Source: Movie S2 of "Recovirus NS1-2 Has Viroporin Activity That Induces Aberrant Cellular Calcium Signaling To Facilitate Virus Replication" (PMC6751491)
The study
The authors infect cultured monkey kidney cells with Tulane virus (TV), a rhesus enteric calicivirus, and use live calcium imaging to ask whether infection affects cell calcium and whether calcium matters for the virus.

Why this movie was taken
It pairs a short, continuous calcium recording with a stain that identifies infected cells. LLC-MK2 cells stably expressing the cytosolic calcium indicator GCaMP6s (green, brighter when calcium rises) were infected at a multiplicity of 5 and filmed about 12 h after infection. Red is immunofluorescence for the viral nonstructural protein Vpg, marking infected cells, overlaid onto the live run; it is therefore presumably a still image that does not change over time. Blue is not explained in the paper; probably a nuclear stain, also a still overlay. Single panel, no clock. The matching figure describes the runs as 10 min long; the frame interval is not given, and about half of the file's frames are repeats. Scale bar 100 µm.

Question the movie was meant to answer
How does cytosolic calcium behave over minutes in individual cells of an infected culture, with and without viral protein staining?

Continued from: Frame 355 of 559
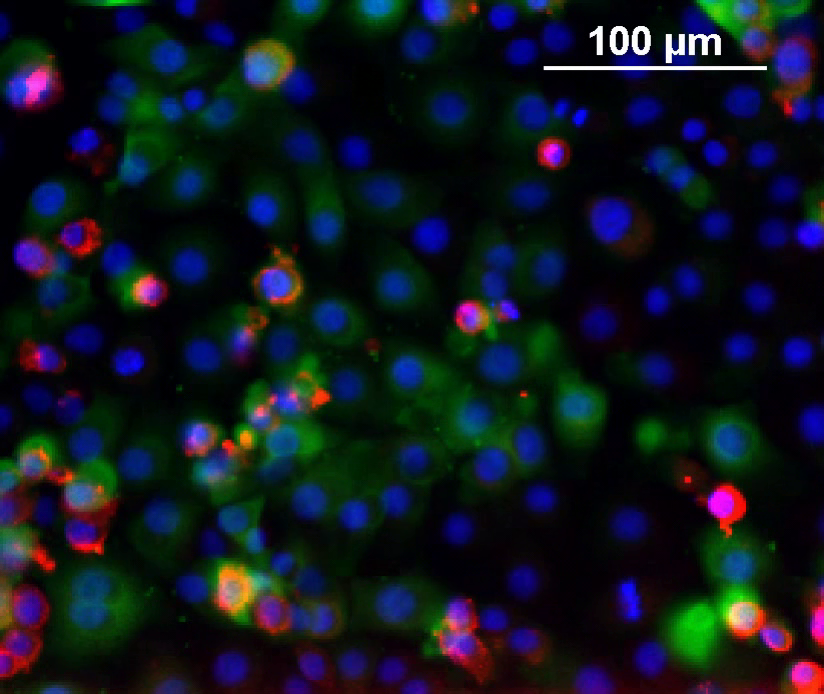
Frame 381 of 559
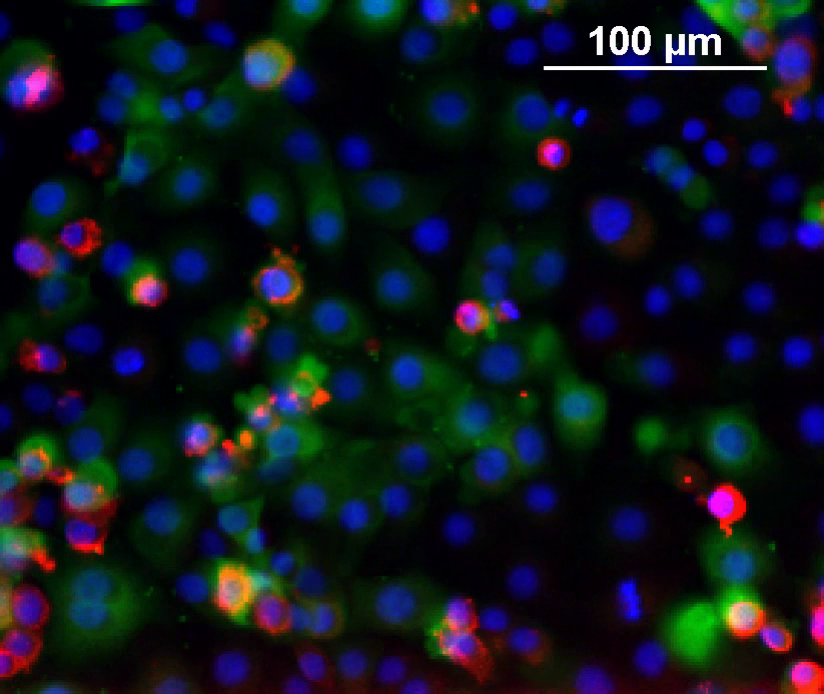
A Vpg-positive cell at the outer end of the blebbing cluster combines strong blebbing with a probable calcium rise. Bulges along its outer edge swell and become multilobed early in the interval, and the whole cell brightens to a peak near frame 368, then partly fades by 381 while lobes remain. Light summed over this end of the cluster rises by about a third at the peak, so the gain is more than cytoplasm being rearranged. Calcium that raises contractility could drive such a burst, though the movie cannot show which came first. The cell on the cluster's left pushes out an indicator-filled lobe over the same period, while the oval over the fragment keeps fading.

At the edge of the field beside the sparsely labelled region, another cell brightens steadily to almost twice its starting GCaMP6s, mostly in its lower half. Calcium there may be climbing slowly.

In the Vpg-rich edge group, the cell with the stained tail gains indicator along its upper margin, probably a filling bleb. The dome on the Vpg-poor cell recedes. Most spread cells stay steady, so the cluster's activity is not setting off a wave.

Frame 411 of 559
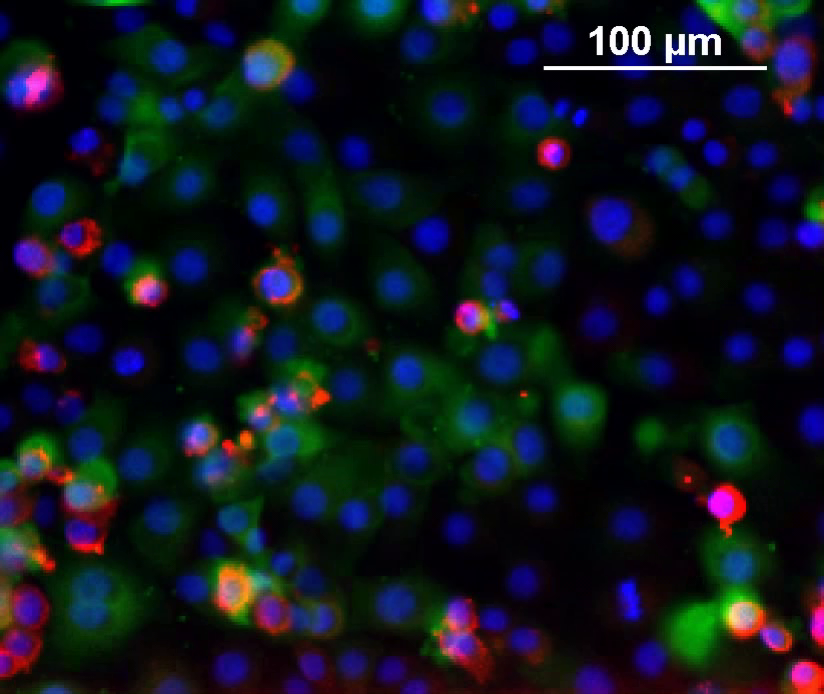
The cell at the edge of the field, beside the sparsely labelled region, now fires the strongest calcium flare so far. After its slow climb, GCaMP6s more than doubles within two or three frames near 383, saturates the recording for about ten frames, then falls to roughly its level at the start of the interval by 411. The brightest signal fills the lower half of the visible cell, and the outline changes little during the jump. A slow rise that ends in an abrupt jump fits calcium-triggered release or a sudden opening of plasma-membrane entry, followed by clearance. A damaged cell losing control of its membrane could start the same way. Some Vpg signal overlaps the cell, but the field cuts it off, so its infection status is uncertain. Nearby cells do not follow, though many there are too dim to report reliably.

In the Vpg-positive cluster, the upper group's outer bulges dim and the left lobe becomes more compact, so that round of blebbing is partly retracting. The Vpg-stained tail in the edge group regains indicator, probably as its bleb refills. Most spread cells remain near calcium balance.

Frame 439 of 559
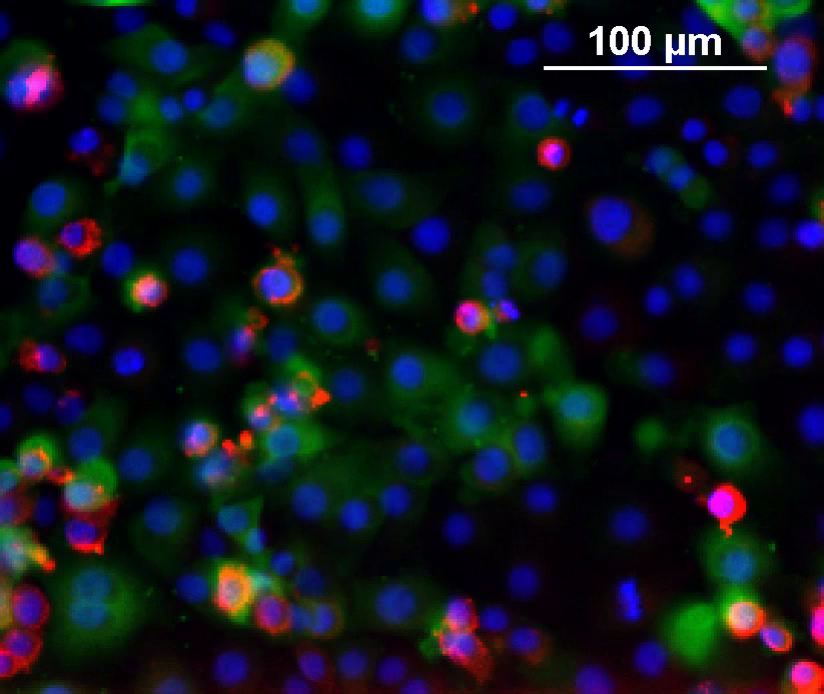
A second cell produces a convincing calcium transient, this time one overlapped by Vpg at the edge of the field, beside the ring-shaped Vpg-positive cells near the lower corner. Its GCaMP6s stays low at first, more than doubles over about five frames to a peak at 425, loses half the gain within three frames and is back near baseline by about 435, with no obvious reshaping. That suggests a brief ER release or plasma-membrane entry, followed by fast pump clearance.

The cell that flared earlier at the opposite edge keeps dimming to the low level it had before its slow climb, well below its brightness early in the recording. Pumping can explain the return; lost indicator may explain part of the low signal. Both cells are cut off by the field, and no neighbour shows a clear independent response, so signalling still looks cell-autonomous.

Surface remodelling continues. The Vpg-poor cell extends a short arm toward its neighbours again, and the Vpg-stained tail in the edge group gains indicator, probably through bleb refilling. The rounded body near the lower edge keeps losing its raised GCaMP6s, as if its calcium is slowly being restored. Most spread cells remain steady.

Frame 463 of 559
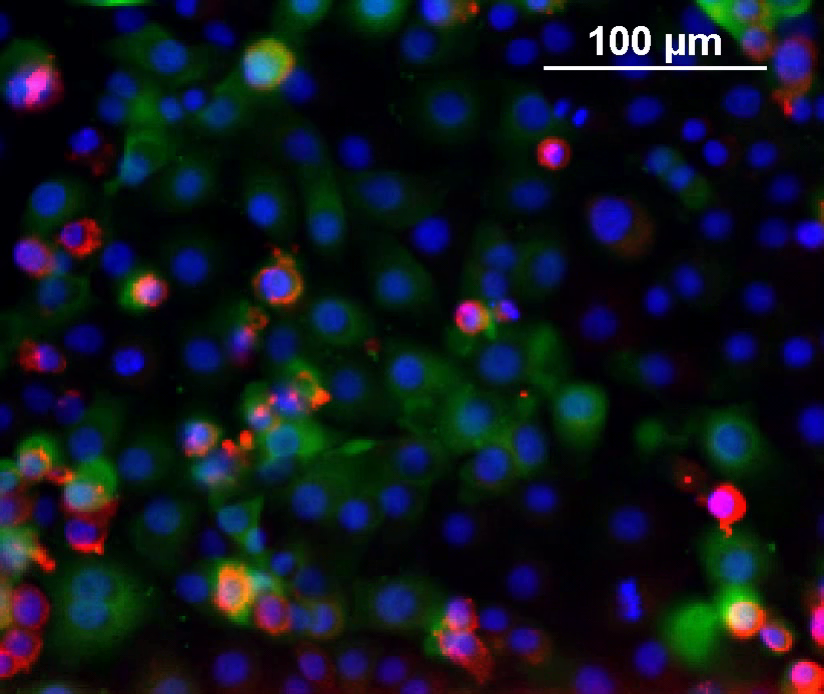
Two Vpg-poor cells raise calcium briefly and almost together, near frames 446–448, but far apart. A narrow cell in the largely unstained group gains about 30% and a cell with a bright perinuclear ring in the sparsely labelled region gains roughly 10–15%. Both brighten as whole cells and fade within about ten frames without reshaping. Cells between them do not brighten in sequence, so chance timing is more likely than a wave.

Below the blebbing cluster, a broad, Vpg-poor spread cell, or the neighbour it borders, builds a local thickening along their shared edge. A thin, spindle-shaped streak of GCaMP6s strengthens there to the end of the interval while the rest of the cell stays dim. Calcium released into cytosol would usually spread within seconds, so a ruffle or fold is more likely.

A rounded Vpg-positive cell far above the cluster brightens, and its summed signal rises by about a quarter, which favours calcium over thickening. The Vpg-poor cell's arm thins and separates from its rounding body, and the Vpg-stained tail loses its recent indicator gain. Most spread cells stay steady, and the two flares seen earlier do not recur.

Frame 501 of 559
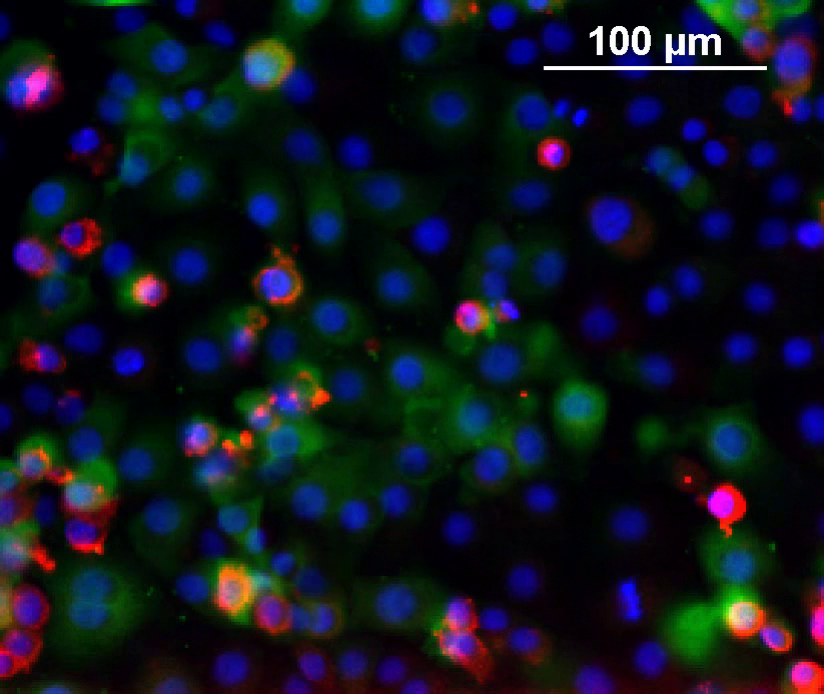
The thickened edge below the blebbing cluster collapses, so it was a short-lived membrane structure. Its GCaMP6s-filled streak shrinks from the start, is a faint trace by mid-interval and then disappears, while the cells on either side keep their levels. If the file spans a 10 min run, it lasted roughly half a minute, which suits an actin-driven ruffle or fold returning its cytoplasm to the cell.

The rounded, Vpg-poor cell beside the largely unstained group loses its arm and then, from about frame 480, brightens over its body by about a fifth and stays brighter. Its outline changes less than its brightness, and the summed signal rises too, so calcium is a better explanation than rounding. This could be the same contractile cycle seen from inside, with calcium rising as the cortex draws the protrusion in.

In the Vpg-rich edge group, the stained tail keeps losing indicator while a new bleb swells on the cell's upper margin, so cytoplasm is moving from one site to another. Indicator begins to return over the fragment in the blebbing cluster. Near the lower edge, the rounded Vpg-poor body becomes slightly lobed. Most spread cells stay near calcium balance.

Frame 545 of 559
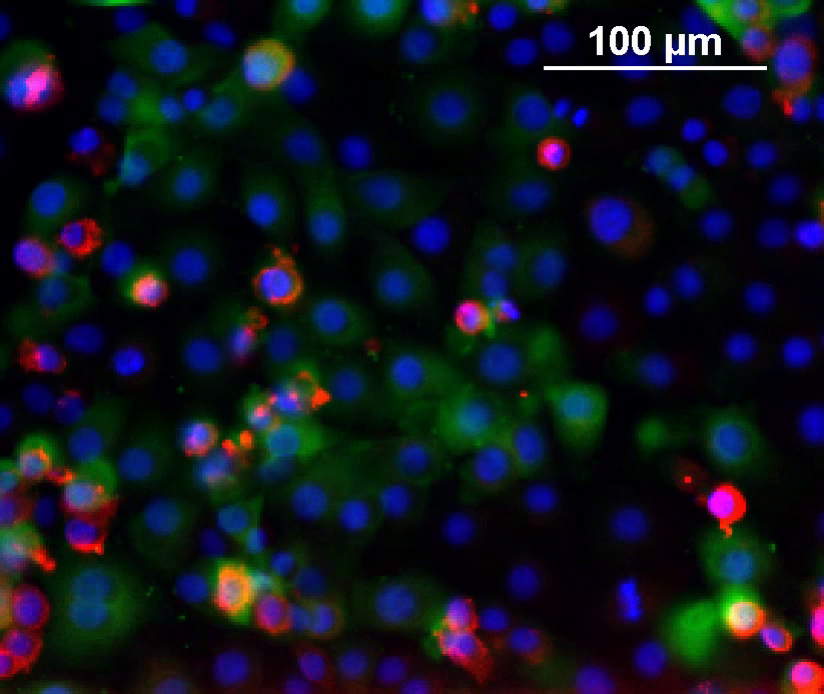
The Vpg-poor cell beside the largely unstained group ends its period of raised GCaMP6s. Its body brightens further to a peak near frame 523, about a quarter above its level before the rise, then falls almost back by 545. As it falls, the cell extends its short arm toward its neighbours once more. Calcium high while the cortex is drawn in and low while it protrudes would fit calcium-driven contraction, but a single such pairing is only suggestive.

The touching pair of Vpg-poor cells in the sparsely labelled region brightens together again near frame 529, by roughly 15–20%, and recovers by about 540. Repetition in the same two cells, without reshaping, makes a shared or coupled calcium signal plausible.

In the blebbing cluster, the left lobe and outer bulge shrink. The small cell above first brightens, around frames 515–523, then loses much of the indicator beside its Vpg-stained body, while the oval over the fragment refills and partly fades. In the largely unstained group, the angular patch fades into the surrounding cytoplasm. Most spread cells remain steady.

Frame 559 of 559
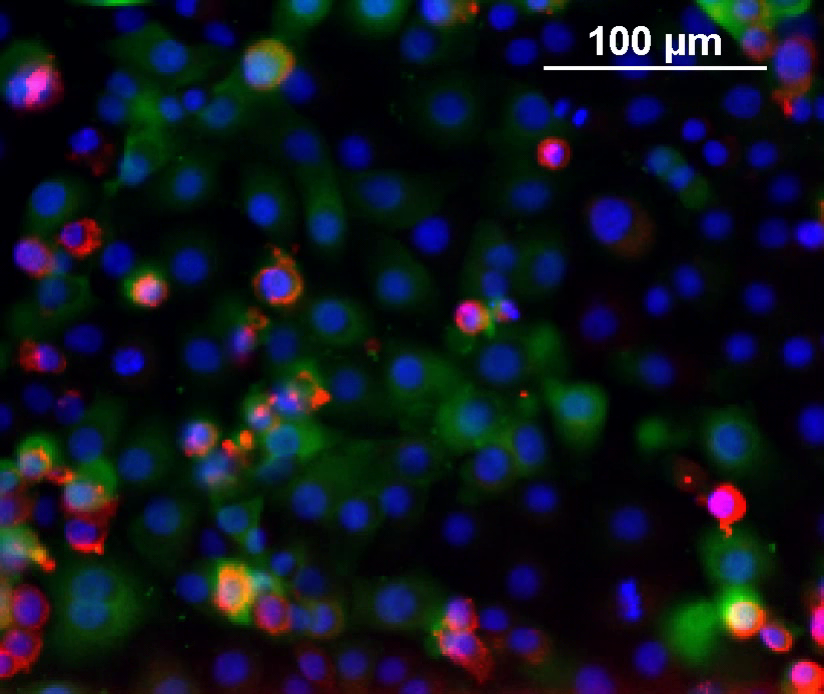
Calcium stays near balance in most cells through the end of the recording. The one small exception is the spread, Vpg-poor cell below a brightly stained round cell at the top of the sparsely labelled region. It brightens as a whole by about a fifth near frame 551 and starts to fall, a weaker repeat of its earlier transient. The Vpg-stained tail in the edge group regains indicator by mid-interval and keeps it, probably as cytoplasm refills its bleb. The Vpg-poor cell beside the largely unstained group holds its newly extended arm while its body stays near the same level.

Across the run, two strong flares with little reshaping are the best evidence for calcium signalling. One overlaps Vpg; the other cell's infection status is uncertain. Smaller whole-cell rises occur in several Vpg-poor cells. Tulane virus NS1-2 has been reported to release calcium from the ER as a viroporin (PMC9340658), but these events cannot link signalling to infection. The stronger association here is between Vpg and rounding and blebbing. Blebs can carry raised calcium themselves as they expand (PMC7817837), so a shape change does not rule out a calcium rise, and steady bright cells remain ambiguous.

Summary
LLC-MK2 cells keep cytosolic calcium low by pumping it into the ER and out of the cell, so GCaMP6s stays dim until release or entry outpaces clearance. At about 12 h after infection the culture is a mosaic: mostly spread, Vpg-poor cells, plus a minority of Vpg-positive cells, many small, rounded and clustered. If the file spans 10 min, one frame is about 1.1 s; much of the stretch before frame 36 is nearly frozen, so times are approximate. Stained and unstained cells fade together by roughly a fifth over the run, most likely bleaching.

Most cells held near balance and no calcium wave crossed the layer. Single cells did signal. A bright top-edge cell peaked near frame 60. A cell at the edge of the field climbed from about 345, flared near 383 and faded through 439. Another flared at 421–435. A rounded, Vpg-poor body rose between about 280 and 312 and declined slowly. Vpg-positive cells were most active at their surfaces: a fragment in the main cluster inflated and faded twice (from frames 76 and 318) and partly refilled near 520, and the cluster's outer cell blebbed and brightened to a peak near 368.

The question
The movie answers this partly. Most cells, stained or not, kept steady GCaMP6s over minutes. The strongest flares were the 383 and 425 events; the second cell overlaps Vpg, while the first is cut off by the field and its status is uncertain. That first cell ended with only about a quarter of its starting signal, so it may have lost indicator through a damaged membrane after its flare. Smaller whole-cell rises, roughly 10–70% and mostly lasting 5–20 frames, occurred in at least eight spread, Vpg-poor cells (for example near frames 70, 104, 280 and 448).

The movie does not show that Vpg-positive cells signal more. Several are steadily bright, but thickness and indicator content could explain that. Summing light over a whole cell helps separate calcium from shape: it favours calcium for the rounded lower body and the outer cluster cell, and redistribution for a compact Vpg-positive cell. No uninfected culture is shown here. In the paper's hours-long companion runs, very bright cells accumulate more in infected cultures than in mock ones. Unstained cells in this movie may still be infected.

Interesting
1. Blebs in Vpg-positive cells refill and retract, so these cells probably keep working actomyosin. The fragment's bleb was brighter than the cells around it and faded while its outline held. In another cell line, GCaMP6s shows raised calcium inside expanding blebs, through STIM–Orai entry (PMC7817837), so some bleb brightness here may be real calcium. I am confident of the repeats, less so of the calcium. Test with a calcium-insensitive fluorophore, an actin reporter and Orai or ROCK inhibitors.

2. A Vpg-poor cell extended a protrusion four times (by frames 113, 321, 439 and 545), and its body brightened between about 480 and 523, after the third had withdrawn. Calcium may help drive the withdrawal, or this may be early infection or normal motility. The repeats are clear; the link is a guess. Compare mock-infected cultures and use a live infection reporter.

3. A touching pair of Vpg-poor cells brightened together twice, near frames 70 and 529. Gap-junction coupling or a shared diffusible signal could synchronize them, or they could be recent daughters. Two events are few. Test with gap-junction and purinergic blockers.

